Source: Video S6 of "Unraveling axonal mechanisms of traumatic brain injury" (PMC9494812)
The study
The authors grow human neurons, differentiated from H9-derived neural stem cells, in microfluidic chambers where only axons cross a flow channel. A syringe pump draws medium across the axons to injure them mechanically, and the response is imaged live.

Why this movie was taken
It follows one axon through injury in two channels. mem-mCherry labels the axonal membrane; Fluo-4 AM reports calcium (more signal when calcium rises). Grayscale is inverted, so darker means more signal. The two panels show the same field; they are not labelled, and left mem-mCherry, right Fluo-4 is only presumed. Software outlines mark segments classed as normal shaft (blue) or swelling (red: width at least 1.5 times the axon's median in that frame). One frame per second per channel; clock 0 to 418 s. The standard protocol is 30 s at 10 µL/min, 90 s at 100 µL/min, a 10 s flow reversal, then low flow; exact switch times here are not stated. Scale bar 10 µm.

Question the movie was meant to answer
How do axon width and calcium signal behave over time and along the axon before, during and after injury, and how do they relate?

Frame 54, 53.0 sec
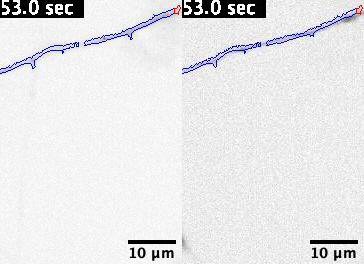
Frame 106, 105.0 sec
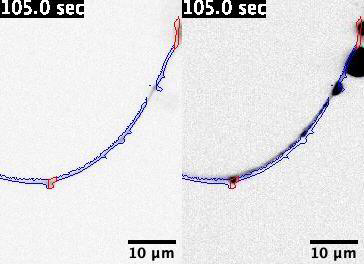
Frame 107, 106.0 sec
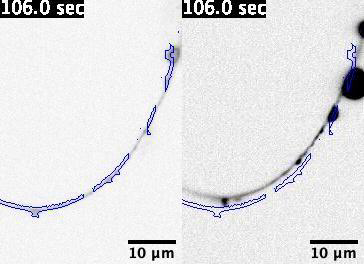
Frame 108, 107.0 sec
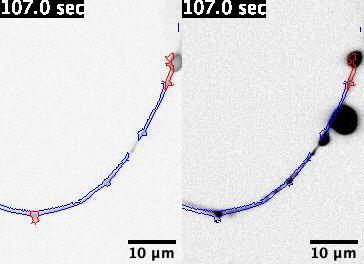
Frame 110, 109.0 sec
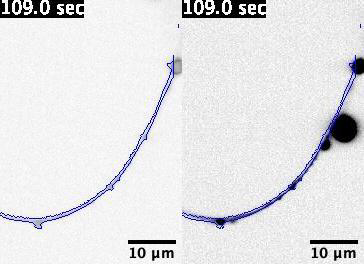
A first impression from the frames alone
The drawn-out membrane strand is lost one second before the calcium jump. Seen: the strand with a terminal bead is present until 85 s and gone at 86 s, and Fluo-4 jumps at 87 s, most strongly at the nearby thickening. Inference: the strand's snapping or recoil could open a small membrane wound or suddenly change local tension, so that tether loss rather than bulk shaft strain is the trigger. A single coincidence cannot establish this.

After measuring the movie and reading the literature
Axon's membrane thread vanishes before local calcium surge
In one human axon pulled by fluid flow, one of three thin membrane threads that were lost or shortened was followed a second later by a doubling of the calcium signal nearby; whether its loss caused the surge is untested.

The decisive tests come first: none could be run. The movie holds one axon, no other injury movie carries calcium, and no dye reports a wound. The timing is real; its cause is not known.

As flow bowed the axon, a strand tipped by a bead was drawn from its low point, mostly 8-11 µm long. It was present at 85 s and gone at 86 s, its bead falling from 75-102 grey levels to noise. Corrected by the membrane signal, calcium at the nearest thickening was still at rest at 86 s and had doubled at 87 s (0.99 to 2.01); the next thickening did the same (0.81 to 2.00), with smaller rises to the right and none yet at the left end. Membrane signal at the near thickening did not change with it, so defocus does not explain the jump.

The pixels add a detail. In the frame where the tether is missing, and only there, the Fluo-4 panel shows a blob of about 2 µm just under the near thickening, cut off within one row, as if the object left during line scanning. The shaft above it was still dim. The blob could be shed axonal material or passing debris: it has no mCherry partner, and its brightness is only that of a resting thickening. The thickening's membrane signal fell in that frame, but to values also seen earlier, and partly recovered.

Counting weakens the causal claim. One of three strand losses or shortenings on this axon was followed by a rise, and two of three clear calcium rises had no strand loss seen before them. Calcium peaked about 2 and 5 µm from the tether's root. The axon did not recoil. A bright calcium ball was at the right edge by 83 s. I hold a shared local failure (40%) and coincidence during rising strain (40%) about equal, tether breakage as trigger at 12% and artefact at 8%.

The paper reports mean calcium surges, swellings mostly not preceded by calcium, and no significant dextran entry; Fig. 3 and Fig. S2 show no strands or single onsets. The nearest other paper opened describes flow-induced varicosities with TRPV4 calcium entry, without tethers. A limited literature search found no report of this sequence. A membrane-only movie shows similar strands forming and going, so the authors' seven calcium recordings could test whether the timing repeats.

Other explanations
1. Coincidence on rising strain, about 40%: mechanosensitive channel or store release at the low, most loaded stretch. For: the axon was displaced about 1-4 px per second before and after; 2 of 3 clear calcium rises had no strand loss seen before them, e.g. x 110-130 from f94-96 and further rises at f106-108; the paper reports a mean surge during injury. Against: same-frame blob beside the thickening.

2. Tether breakage as the trigger (first reader), about 12%. For: order and 2 µm distance. Against: 1 of 3 losses only; peak not at root; no axon recoil.

3. Artefact, about 8%. Defocus of the whole segment is excluded for the calcium jump: mCherry at x 46-60 went 451 to 464 while Fluo-4 went 445 to 932. The tether could have left the focal plane rather than broken; its bead did blur earlier. It did not return in f87-92.

4. Calcium arriving from upstream: a very bright Fluo-4 ball was at the right edge by 83 s, before tether loss. It formally meets part of the first reader's refuter if it belongs to this axon, which is not established. The intervening shaft (x 95-130) was at baseline in f87 (0.73, 0.74), which speaks against a slow wave.

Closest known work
Nearest opened: PMC9494812 (source; text passages, Figs 3 and S2): same injury and mean calcium surge; no strands, no event timing. PMC7886671 (passages opened): fluid puffing induces axonal varicosities within 5 s, with a model of TRPV4-mediated calcium entry; same flow-to-calcium idea, no tether. What is left as new is one timed sequence: strand loss, one-frame blob, calcium rise at neighbouring thickenings.

Seen only as search openings, not opened: PMC10050709 (calcium influx at plasmalemmal lesions); PMC5864927 (astrocyte calcium under fluid shear); PMC7817837 (calcium rise in expanding blebs); PMC11166569 (membrane tension and Piezo1). Seven searches (40 are six of them by list; no more were possible) returned no paper linking loss of a flow-drawn axonal tether to calcium onset; this is a limited search.

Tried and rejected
Whole-axon recoil: an apparent jump in a check was not borne out by the steadier outline track. Channel order within a frame: correlation -0.57 with backward motion hints that Fluo-4 is taken before mCherry; not relied on, so the order of blob and tether loss within the second is unresolved. Searches for off-axon or sharp-edged blobs were swamped by axon and outlines or missed the known f87 blob, so no chance rate is claimed. Compression-block edge: not the cause by position, as row 163 is not a multiple of 8. Tether B (x 56-72) shortened after about 50 s: Fluo-4 342-376 in f49-62. Tether C (left edge, last seen 74 s): 291, 299, 252 in f75-77; it may have drifted out of view. mCherry loss at the thickening as proof of shedding: withdrawn, since values before and after overlap.

